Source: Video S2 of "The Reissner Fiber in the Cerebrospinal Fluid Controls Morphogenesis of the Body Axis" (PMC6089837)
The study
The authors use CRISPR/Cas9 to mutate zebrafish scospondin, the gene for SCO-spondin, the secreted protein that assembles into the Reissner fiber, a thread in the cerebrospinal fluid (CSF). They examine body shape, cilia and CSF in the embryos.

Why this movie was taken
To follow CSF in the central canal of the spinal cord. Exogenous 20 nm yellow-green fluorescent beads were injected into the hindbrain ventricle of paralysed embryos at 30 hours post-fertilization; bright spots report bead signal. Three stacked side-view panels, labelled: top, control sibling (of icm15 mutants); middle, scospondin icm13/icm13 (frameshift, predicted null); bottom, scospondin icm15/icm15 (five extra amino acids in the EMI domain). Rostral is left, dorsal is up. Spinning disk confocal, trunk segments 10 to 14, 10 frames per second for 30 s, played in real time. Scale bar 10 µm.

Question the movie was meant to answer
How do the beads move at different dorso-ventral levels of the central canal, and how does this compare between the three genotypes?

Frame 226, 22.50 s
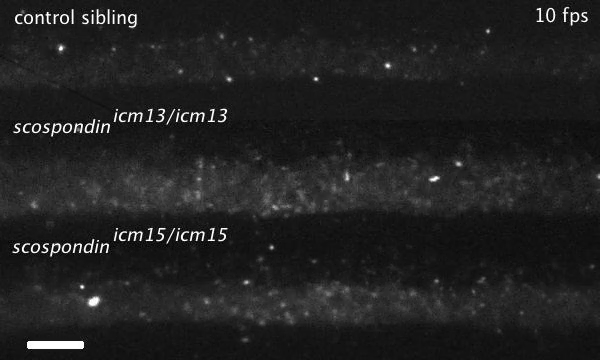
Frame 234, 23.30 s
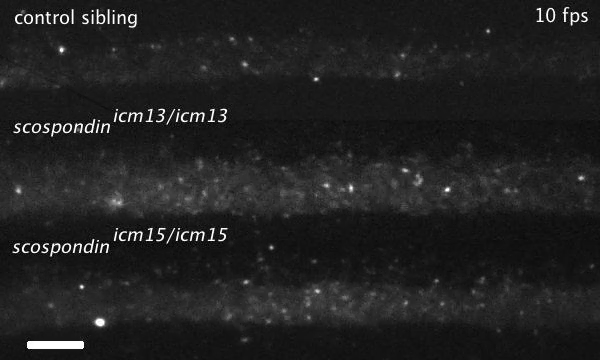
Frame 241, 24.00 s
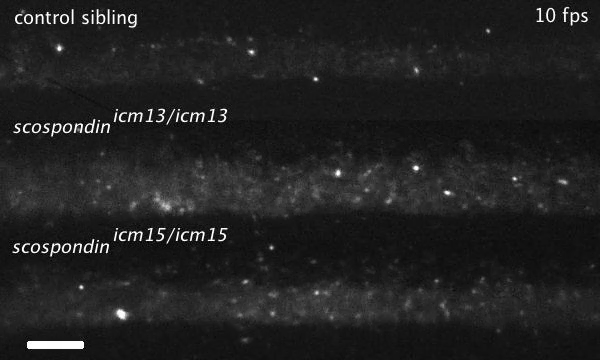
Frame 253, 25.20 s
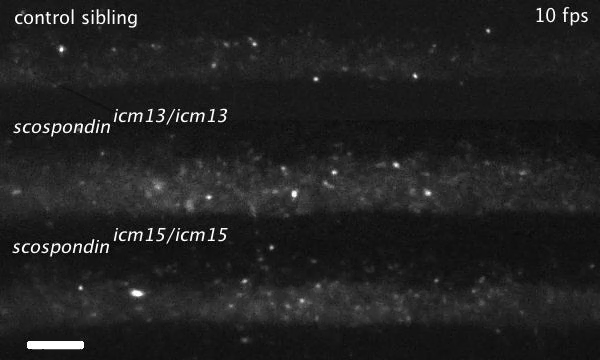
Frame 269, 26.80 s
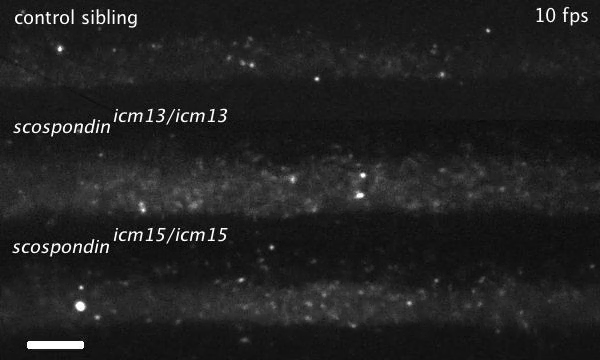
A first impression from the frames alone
A loose multi-spot group travels as a coherent unit, as if beads were held in an unseen strand or gel. Seen: a compact spot near 23.0 s becomes a patch several micrometres wide with several discrete points by 23.3-24.0 s. It keeps moving tailward to about 24.7 s, spreading and regathering, then forms an upright streak and splits. A similar short string of spots lies on the floor at 17.9 s, and a cluster with a tail appears at 27.3 s. Established: shear plus diffusion should separate unlinked small clusters and give no reason to regather. Inference: the beads may be bound to soft extracellular material carried in CSF, such as fiber precursors that need no SCO-spondin, cell debris or mucus-like matrix. No such group stands out in the sparser control panel, but its low bead number makes that comparison weak. A chance crowd of beads in a ciliary vortex is the main alternative.

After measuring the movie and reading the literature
Drifting bead bunch pulled apart near canal floor
One bright bunch of beads drifts along the floor of a mutant's spinal canal for about two seconds, but its parts separate steadily with no recoil, so known flow around cilia, perhaps acting on a loose bead clump, explains it better than an unseen strand, although a weak link cannot be ruled out.

Cilia on the floor of the embryonic central canal push CSF tailward below, with headward return above. The first reader saw a bead cluster in the scospondin null travel, spread, regather and split, and proposed an unseen strand or gel.

The test that would settle this cannot be run: there is no cilia or matrix label, no matched bead density, and one embryo per genotype. My panel-wide pair test is also too weak. It needs about six realistic clusters before it responds, so it cannot speak to one event.

The packet itself is real. It is one event, frames 231-253. A compact spot breaks into several points that travel about 15 µm at roughly 10 µm/s. From frame 233 to 251 its signal lies at or above the 96th percentile for its own position. Of 11 long bright floor packets examined in three panels, it alone combines several peaks with long travel; the others are mostly single or slow particles. That counts against calling it commonplace, although control bead density is low.

The coherence is weaker than it looked. Both separations I could measure grow steadily: a trailing spot from 3.7 to 8.4 µm, and the final halves from 2.6 to 9.1 µm, each in 0.4 s and without recoil. The final parts go into the opposed streams. Steady separation is what the reader said would refute a bond, though a link that had already torn would look the same.

Regathering does not need a bond. By hand, two spots at 17.9 s part to 4.8 µm and meet at 0.8 µm. Automatic linking finds tracks coming together in control (2) and icm15 (3) as well. At 27.3 s one particle looks split in two frames and whole soon after, with similar light, consistent with blur. The upright streak lies beside a fixed bright structure. Average displacements suggest that the fast floor stream slows there, but the structure may bias this, and automatic tracks did not confirm a special site.

The source paper reports opposed flow, equal between genotypes, with single-bead plots and no bead group in anything I read; its Figure 1 shows no Reissner material in the icm13 canal. The nearest paper, PMC6989091, reports recirculation regions with the same beads and filters aggregates.

Shown: one travelling packet that comes apart steadily. Inferred: local ciliary flow (55%), perhaps on a breaking bead clump (25%). A weak natural matrix remains possible (12%). I judge the strand or gel reading not supported and the finding of low interest.

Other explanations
1. A loose bead clump entering compact and breaking up, about 25%. For: starts as one bright spot; beads are sonicated before injection; later eLife work filters 'big aggregates'; a large compact blob is seen in icm15. Against: signal rises two- to three-fold after the first spot, so something also enters the focal section. It combines easily with the best explanation.

2. Beads in soft extracellular material (gel, strand, debris, vesicles), about 12%. For: 1 packet with 3-5 peaks keeps together about 1.5 s; it is the only one of 11 packets of this kind, and it is in the null; vesicles and particles are known in this CSF. Against: 2 of 2 measured separations grow steadily with no recoil or maximum up to 8-9 µm; bunching also occurs between separate tracks in control and icm15. Figure 1D shows no Reissner immunoreactivity in the icm13 canal, which argues against SCO-spondin material but not other matrix. A weak tearing link is not excluded.

3. Chance overlap with out-of-plane beads, codec or saturation, about 8%. Against: at or above the 96th percentile for its own position for nearly 2 s. Clipping, smear and the fixed structure do exaggerate it.

4. An effect of the genotype: untestable with one embryo per genotype and unequal bead density.

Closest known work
PMC6989091 (opened in passages) is nearest: same 20 nm beads, 30 hpf canal. It reports a few recirculation regions (vortices) in bead tracks, models them from gaps between cilia or unequal beat frequencies, and filters out big aggregates. Same: flow able to bunch and part beads. Differs: no multi-spot packet or scospondin mutant in what I read.

PMC6143598 (opened in passages): bidirectional flow and local vortices for beads and endogenous particles. Same kind of motion; no bead group in what I read.

PMC6089837 (source, opened): flow equal between genotypes.

PMC10617989, PMC10696872 (not opened, search openings only): fibre tension; mouse knockout.

Left as new: only one undescribed travelling multi-spot packet in one embryo, with no mechanism shown.

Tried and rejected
- One smeared bead for the whole main event: flux rises two- to three-fold.
- Pair-correlation was normalised two-fold low; doubled, the brightest 600 icm13 spots give about 1.3 at 1.5-2.5 µm (14 pairs), about 1.0 at 1500 spots. Replaced by shuffles.
- My first positive control used very bright tight clusters (1 cluster detected; counts 242, 331, 317 for 1, 3, 6). With realistic ones a single cluster is missed, so I withdraw the claim that the panel test speaks against this event.
- I also withdraw the claim that control and icm15 show the same event as often: their packets are mostly single or slow particles.
- A unique bunching site at x about 190: not confirmed automatically; automatic linking is poor for fast spots, and it did not pick up the hand-followed 17.9 s pair either.
- Group counts at matched spot number were at or below shuffle means except 1 frame against 0.5 in icm13, so no excess, with the same low sensitivity.

